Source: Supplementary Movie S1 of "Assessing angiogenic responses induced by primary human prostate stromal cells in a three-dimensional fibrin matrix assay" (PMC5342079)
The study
The authors use a three-dimensional culture assay to study how human endothelial cells respond to factors secreted by stromal cells and to drugs. Human umbilical vein endothelial cells (HUVECs) are attached to gelatin-coated dextran (Cytodex) beads, and the beads are embedded in a fibrin matrix.

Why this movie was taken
It is part of the basic description of the assay over time. The culture received concentrated conditioned medium from stromal cells; which stromal culture it came from is not stated for this movie, and no drug is mentioned. It is a single greyscale panel, apparently transmitted light, with no fluorescent marker. The round objects in the first frame are the HUVEC-coated beads. The printed clock runs from day 0, 0:00 to day 10, 19:18, in 377 frames (about 41 min apart on average; the interval is not stated). Scale bar 300 µm.

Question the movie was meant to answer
How do the endothelial cells on the beads behave in the surrounding matrix over the assay, and when does any change occur?

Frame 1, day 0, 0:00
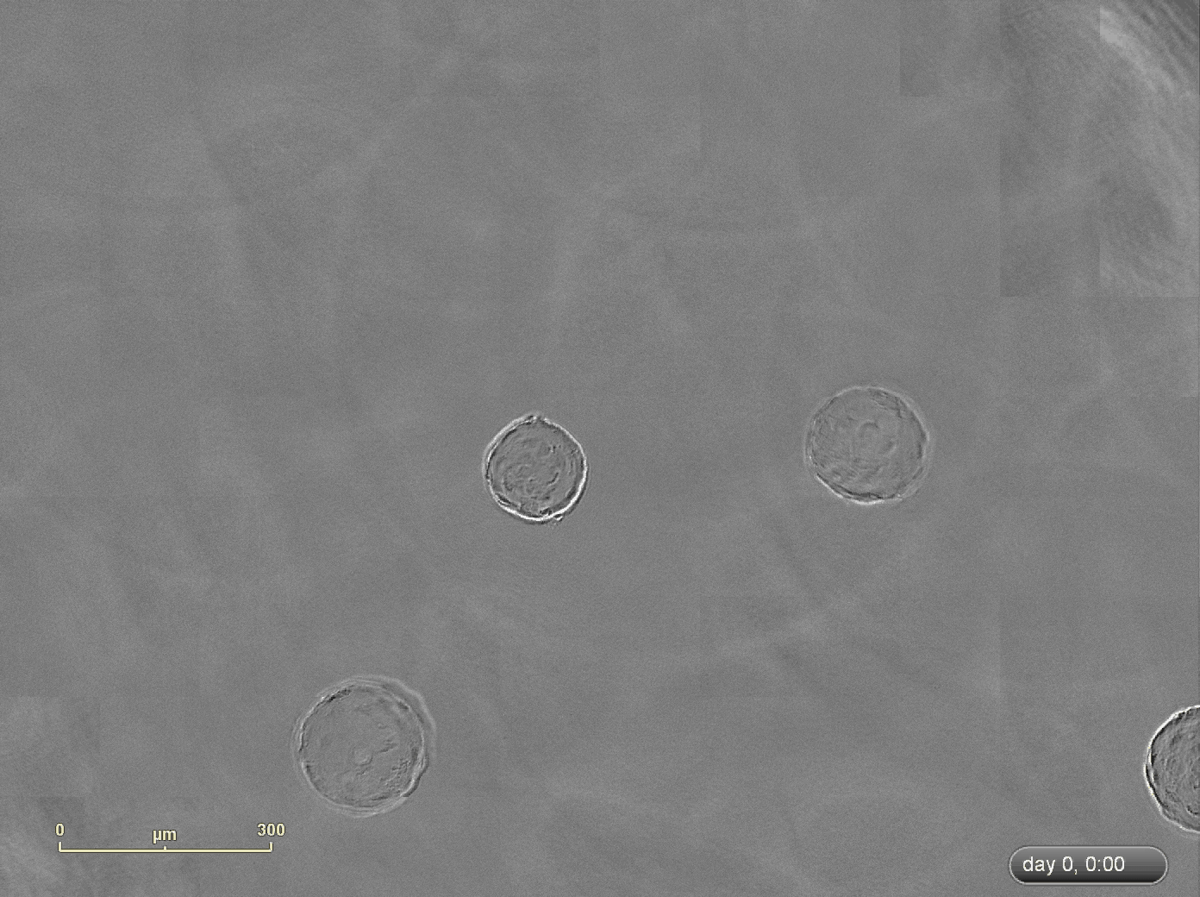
Human umbilical vein endothelial cells cover gelatin-coated dextran beads set in fibrin, so each bead acts as a stand-in for a parent vessel: a sheet of endothelium on a scaffold it can grip through integrins, facing a provisional matrix like that of a clot or wound. In other work with this kind of assay, VEGF and stromal factors such as HGF and angiopoietin-1 prompt some cells to become invasive tip cells. These extend filopodia and degrade fibrin with membrane-type matrix metalloproteinases, while stalk cells behind them divide, keep their junctions and may form a lumen. Here the stromal signals come only as concentrated conditioned medium, so the test is whether soluble factors can make the endothelium leave the bead, and after how long.

At the start the endothelium is still confined to its beads. Three whole beads and part of a fourth, about 150 to 190 µm across, carry a thin, slightly uneven rim and surface wrinkles that are probably flattened cells, with small bumps on the smallest bead that may be less spread cells. No process enters the fibrin, and the gaps between beads contain no obvious cells, so any later strand can be traced to a bead. Without a marker, cell viability and junctions cannot be judged.

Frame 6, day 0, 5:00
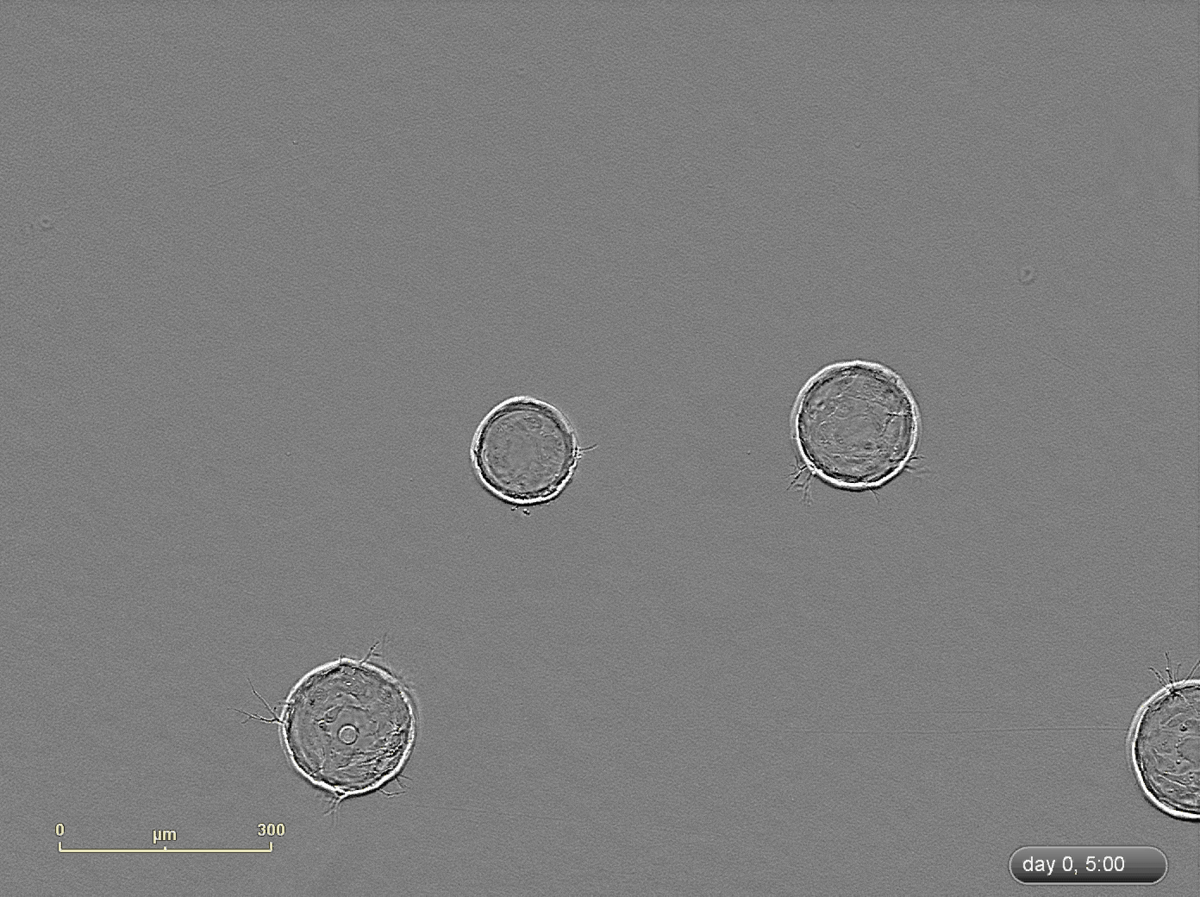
The endothelial cells have begun to probe the fibrin within five hours. A few cells on every bead now send out thin, branched processes, most about 20 to 45 µm long and the longest, on the largest bead, roughly 75 µm. The rims looked almost smooth in focus at 2 h. Short spikes appeared on at least two beads by 3 h, and every bead had active sites by 4 to 5 h, so the blurred first frames do not explain the delay.

This is too fast to need cell division. It is probably actin-driven extension, with integrins gripping fibrin fibres and fine tips passing through the gel's pores before much proteolysis. The processes resemble tip-cell protrusions, but no cell body has clearly left a bead, so these are not yet sprouts.

Only scattered sites are active, which could reflect Notch-based selection or simply which cells lie in the focal plane. The processes point in various directions, as expected if the soluble factors are evenly distributed.

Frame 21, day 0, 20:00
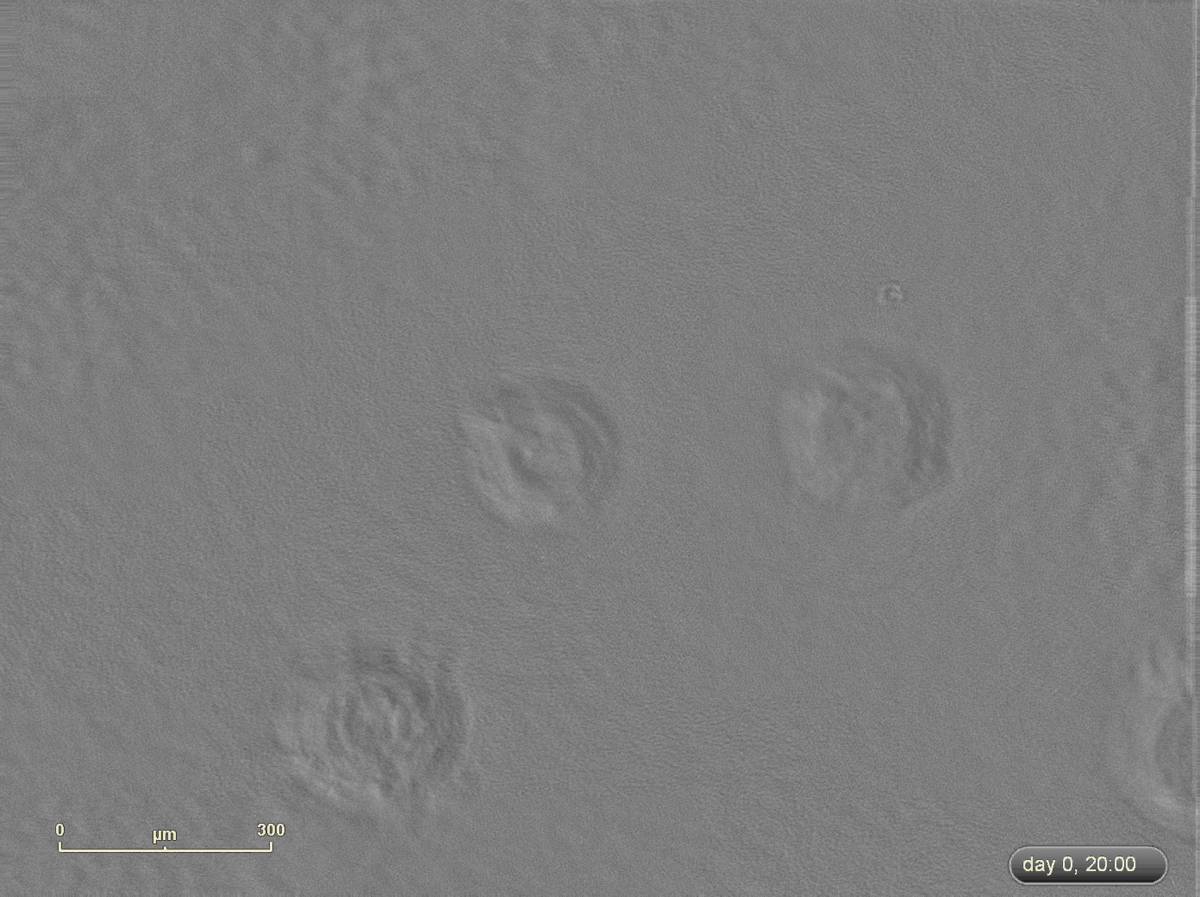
The endothelial cells are still testing the fibrin rather than invading it steadily, though a few protrusions are becoming more substantial. Up to 18 h, individual processes come and go: one on the upper right bead reaches roughly 90 µm by 12 h, is about half that at 15 h, then is long again at 18 h. Some of this could be a tip leaving focus, but repeated extension and retraction fits actin-driven protrusions whose grip on fibrin is not yet stable. The smallest bead gains new processes by 15 to 18 h.

On the partly visible bead, fine spikes give way to thicker, stubby projections by 15 to 18 h. Cytoplasm is probably moving into them, perhaps with local fibrin degradation, as an early step toward sprouting. A small rounded body beside the largest bead, where a process lay at 12 h, could be a cell, a swollen tip or a shed fragment.

At 20 h defocus hides the processes, so neither their loss nor bead enlargement can be inferred.

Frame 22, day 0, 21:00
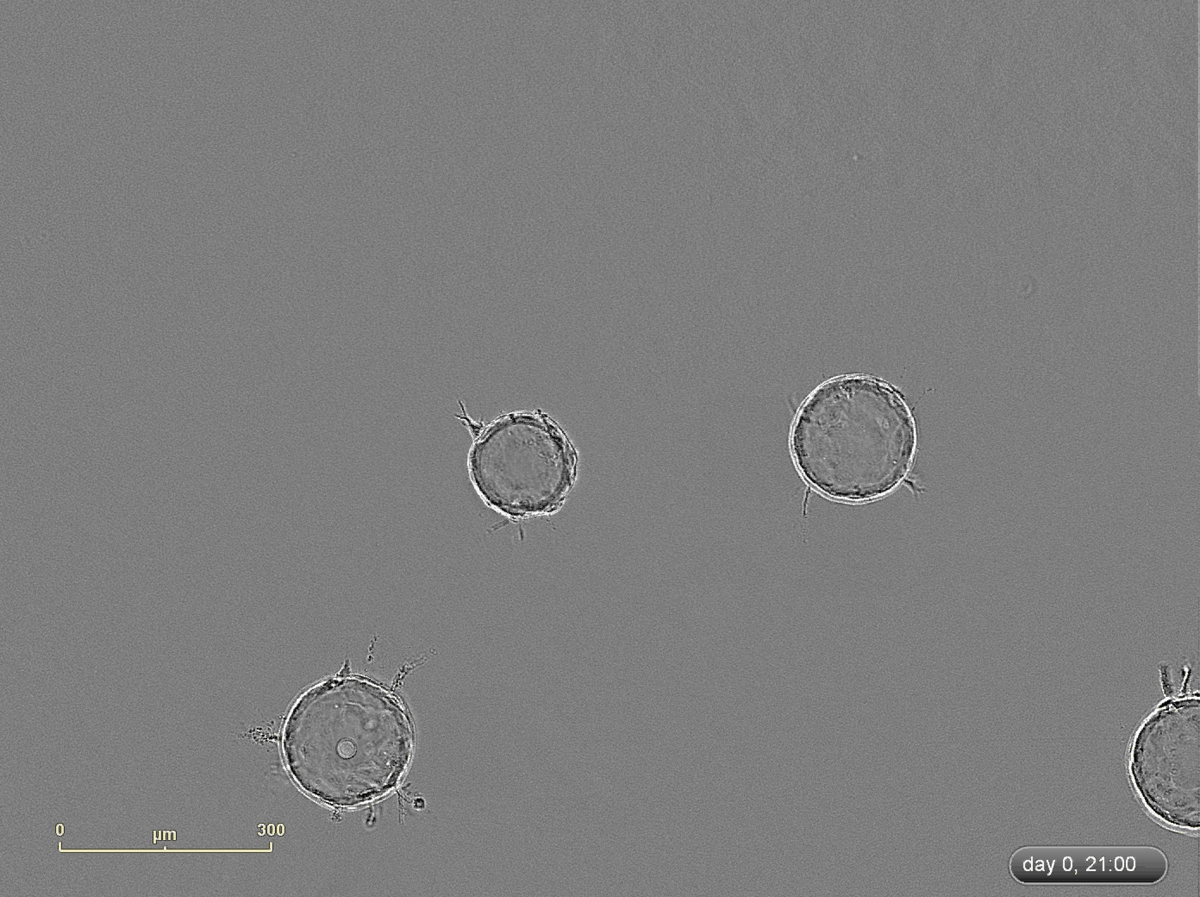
The endothelial cells kept their protrusions through the blurred frame. With focus restored, every bead again bears processes, and the beads are still about 150 to 190 µm across, so neither collapse nor swelling occurred. What changed within this hour itself cannot be read.

Invasion remains at the probing stage. Most processes reach about 30 to 60 µm, and the longest, on the largest bead, about 75 µm, little beyond the reach seen at 5 h. The cells are probably spending this time building adhesions and clearing fibrin rather than advancing. The best candidates for sprouts are the two thick projections on the partly visible bead, roughly 45 µm long, and a broad-based, forked process on the smallest bead, whose shape suggests cytoplasm entering behind branching, filopodia-like tips.

On the largest bead, several processes look dotted, which could mean thin extensions weaving through the focal plane or fragments left by retraction. The rounded body persists beside it, its identity still unresolved. No strand of cells has formed.

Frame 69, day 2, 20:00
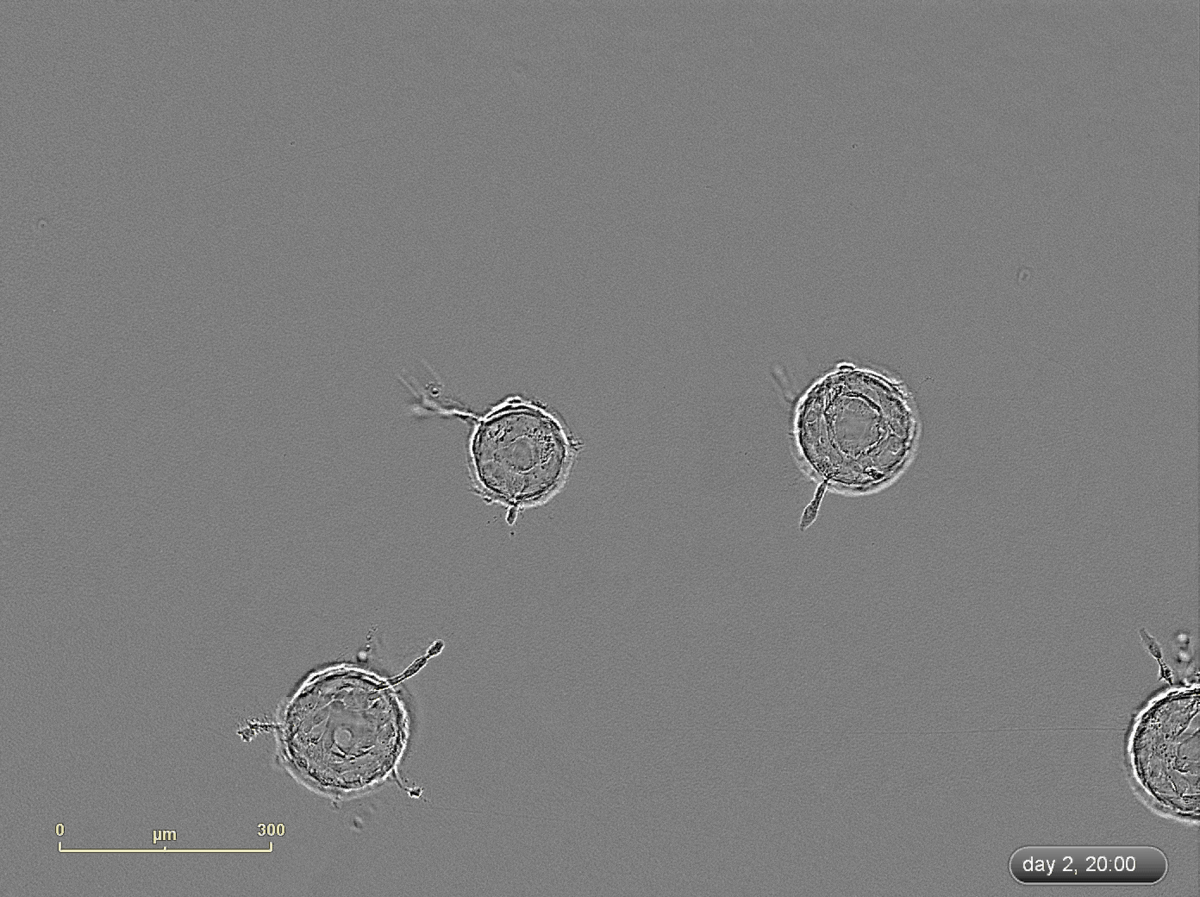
The endothelium is shifting from probing with many processes to investing in a few, and some cells are probably moving their bodies into the fibrin. On the smallest bead the forked process stays short through day 1, gains a stalk with a knobbed end by day 2, 4:00, and now reaches about 120 µm with splayed tips. On the largest bead a spindle pushes out from almost nothing at day 2, 12:00 to nearly 120 µm by 19:00, beside the dotted trail of an earlier process, then rounds its tip and draws back to about 100 µm. The upper right bead loses its lower right process by day 1, 20:00, while a stub on its lower left becomes a spindle about 70 µm long, mostly after day 2, 12:00.

These swollen ends on narrow necks, also seen on the partly visible bead, suggest that cell bodies, perhaps with nuclei, lead while thin tails hold onto the bead. The long delay fits a need for fibrin proteolysis, yet once a body leaves it can move at over 10 µm per hour. These could become sprouts if followers enter, or detach as single cells; no multicellular strand or lumen is evident. The rounded body beside the largest bead now appears tethered by a thin process, favouring a swollen tip or cell over a shed fragment.

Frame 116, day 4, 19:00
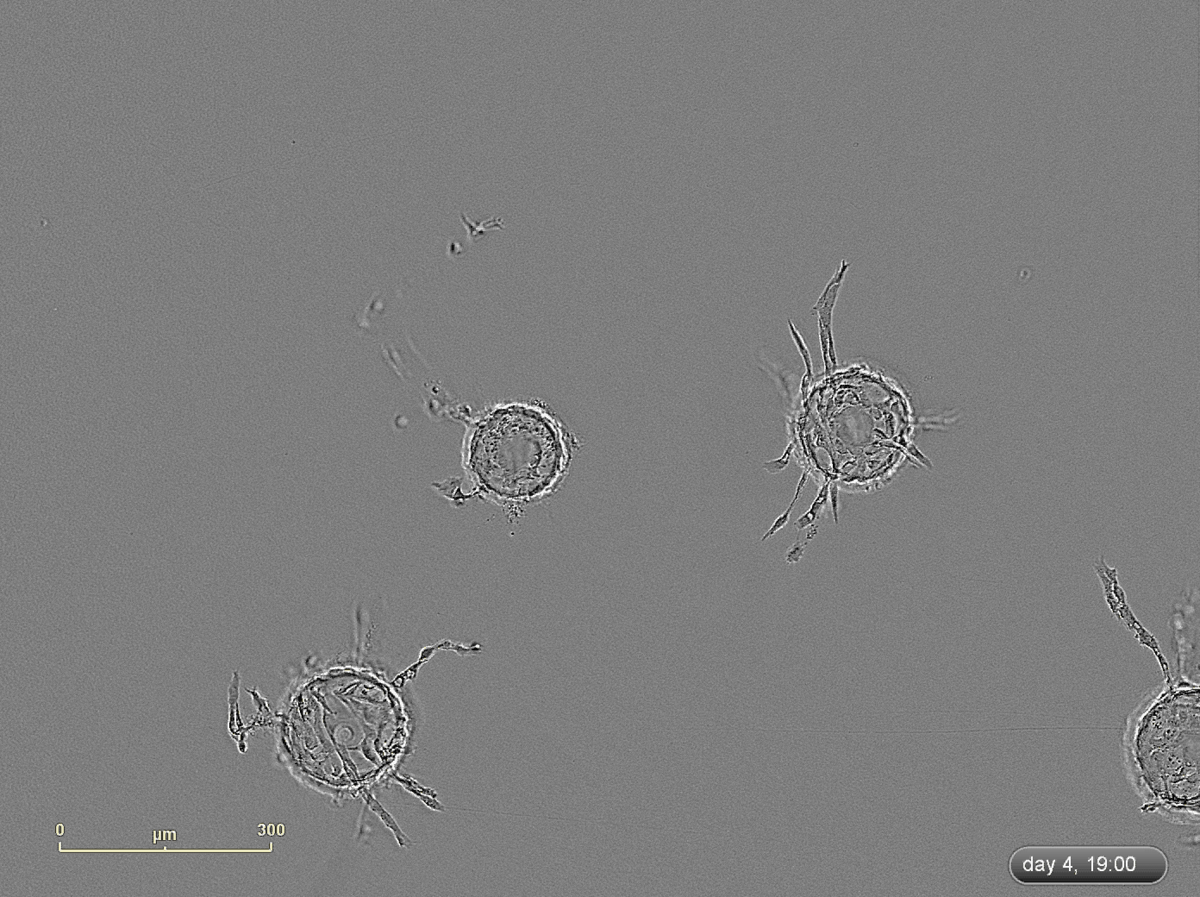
The endothelium has moved from probing to sustained invasion, with two outcomes: sprouts anchored to their beads and leading cells that are lost. On the partly visible bead, a process of about 85 µm advances steadily to a broad strand of roughly 200 µm. That length suggests follower cells have joined the leader, though no boundaries or lumen can be made out. On the smallest bead, the leading cell stretches out and breaks free between day 3, 14:00 and 15:00, when the two facing ends round up and draw apart as a taut link would. It probably migrates on alone and ends roughly 270 µm away. The faint pieces along its path could be shed remnants, followers or an out-of-focus tether.

The upper right bead keeps a single main sprout in focus until day 3, 12:00. Its leading cell turns granular by 20:00 and has largely broken up by day 4, 19:00, so it is probably dying, while several more sprouts emerge, mostly after day 4, 3:00, the longest near 155 µm. The earlier narrowing to a few protrusions was therefore temporary. Such late recruitment could reflect slow protease induction or cell division on the bead. The largest bead's main process reaches about 175 µm by day 4, 3:00, then draws back to about 150 µm while new ones emerge.

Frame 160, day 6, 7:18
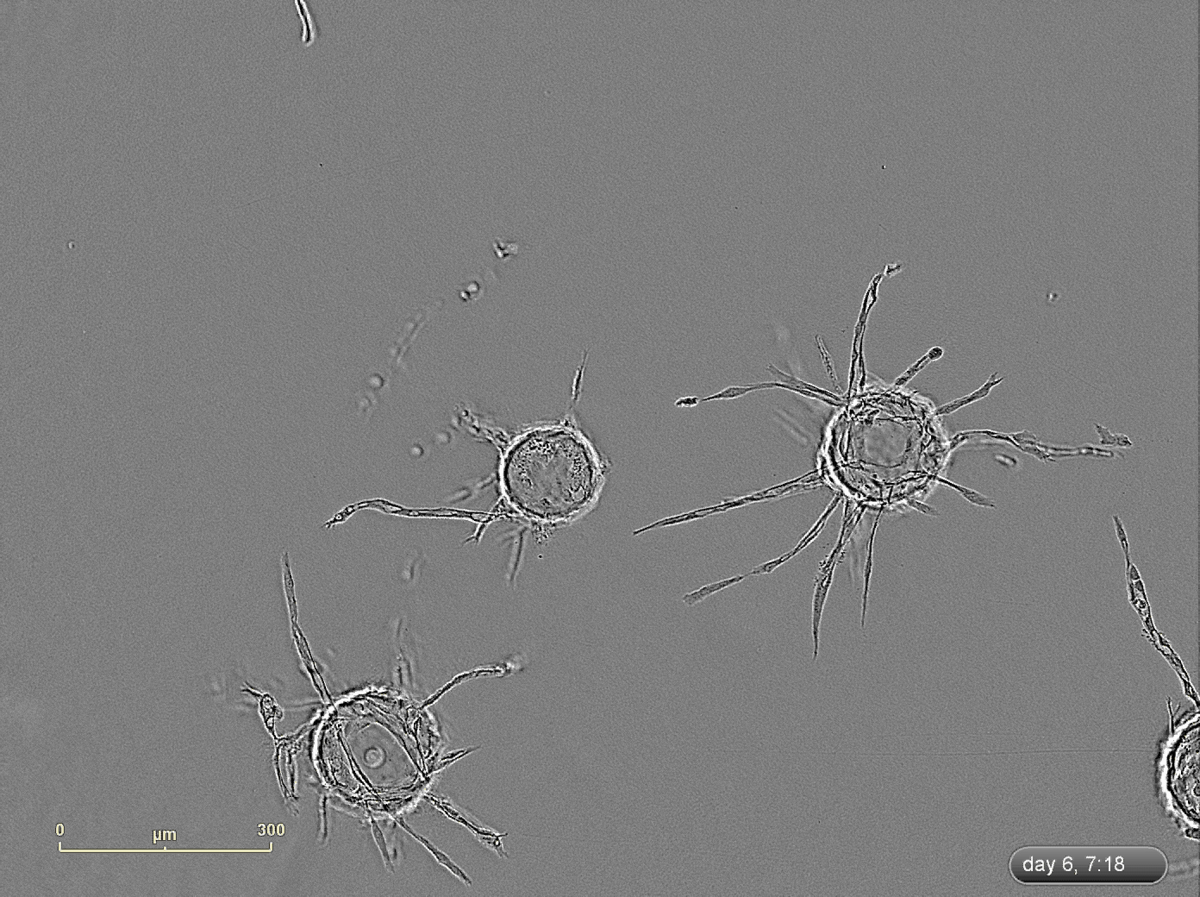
The endothelium is now in its main outgrowth phase, and most of the gain comes from sprouts that stay anchored. The upper right bead goes from several short sprouts to about ten radiating ones, the longest near 280 µm. A stub of about 60 µm on the smallest bead becomes a thin sprout of roughly 250 µm, averaging 5 to 6 µm per hour. The largest bead adds a sprout of about 220 µm, while its older ones gain about 50 µm or less. From day 6, 4:48 a sprout from another bead, out of view, enters the field.

The partly visible bead's strand reaches about 330 µm by day 5, 14:00, then loses its leading cell within the next hour. The strand shortens by about 45 µm and its new end rounds, probably because it was under tension, before it re-extends to almost 300 µm. Swellings along its shaft are probably nuclei of follower cells; paired edges do not prove a lumen. The freed cell crawls on and by day 6, 5:18 lies against the tip of a sprout from the upper right bead, though overlap does not establish a junction.

By contrast, the cell that detached earlier from the smallest bead gains no ground and now looks like small rounded pieces, so it has probably degenerated. Detachment alone therefore does not settle a cell's fate.

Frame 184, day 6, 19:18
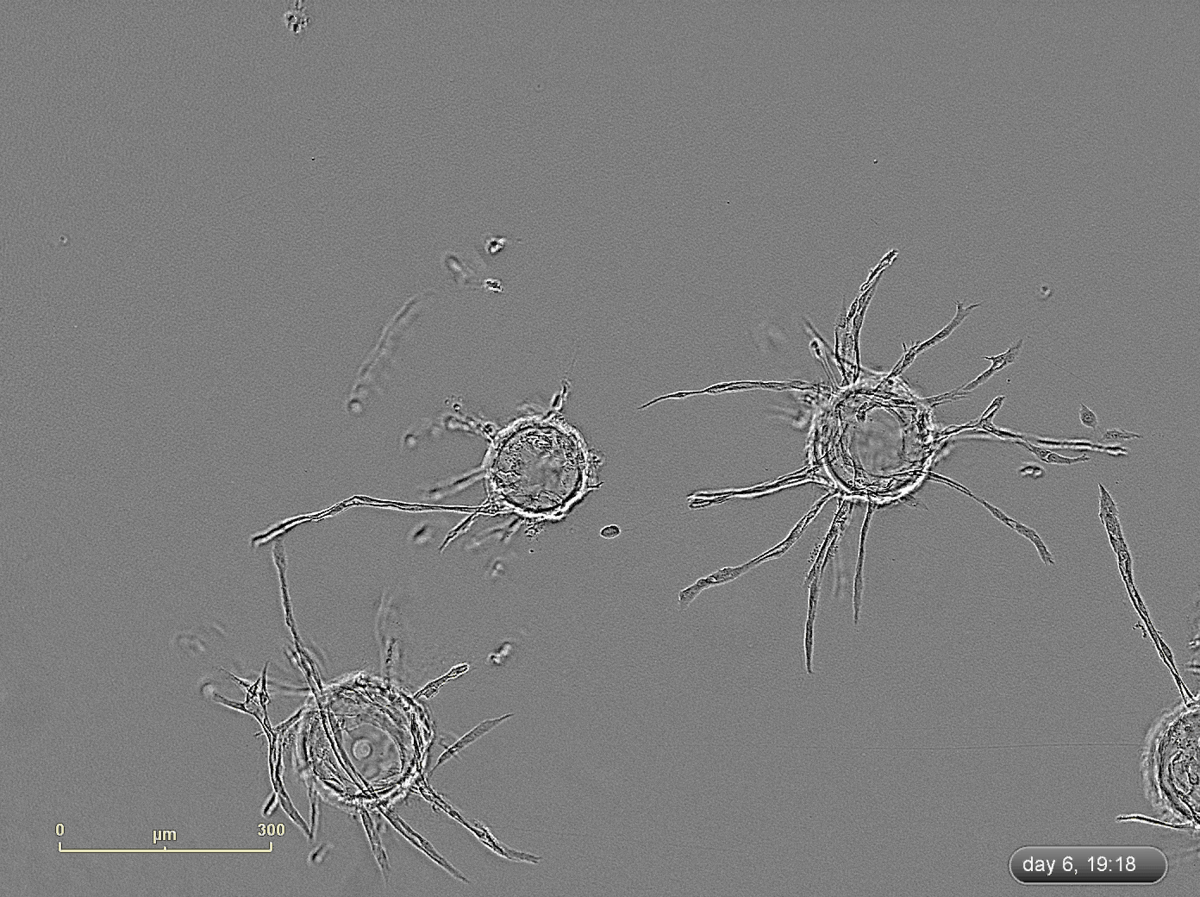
The endothelial sprouts are now long enough to meet, and outgrowth comes with pruning. The smallest bead's main sprout lengthens from about 250 to 340 µm. Its end touches the largest bead's upward sprout at about day 6, 14:48 to 15:18, but the tips part again, by roughly 20 µm at 17:18, before the sprout slides across and runs some 35 µm past from 18:18. This first contact was therefore a brief encounter of tips, and the later overlap may be a crossing at different depths, since the two sprouts are no longer equally sharp; neither junctions nor a shared lumen can be seen.

Contact is not inevitable elsewhere: the partly visible bead's strand comes within about 20 µm of the upper right bead's sprout at 11:18 and stays near it until 17:18, then draws back about 30 µm by 18:18 with a blunt end, although its tip is pointed again by 19:18.

On the upper right bead, one sprout grows from about 90 to 215 µm, roughly 10 µm per hour. Its formerly longest sprout shortens from over 300 µm to about 190 µm, leaving its leading cell as a rounded body more than 100 µm ahead. A side branch also appears to release a cell body, which ends beside a neighbouring sprout. Weak leader–follower junctions or retraction under tension could explain these losses.

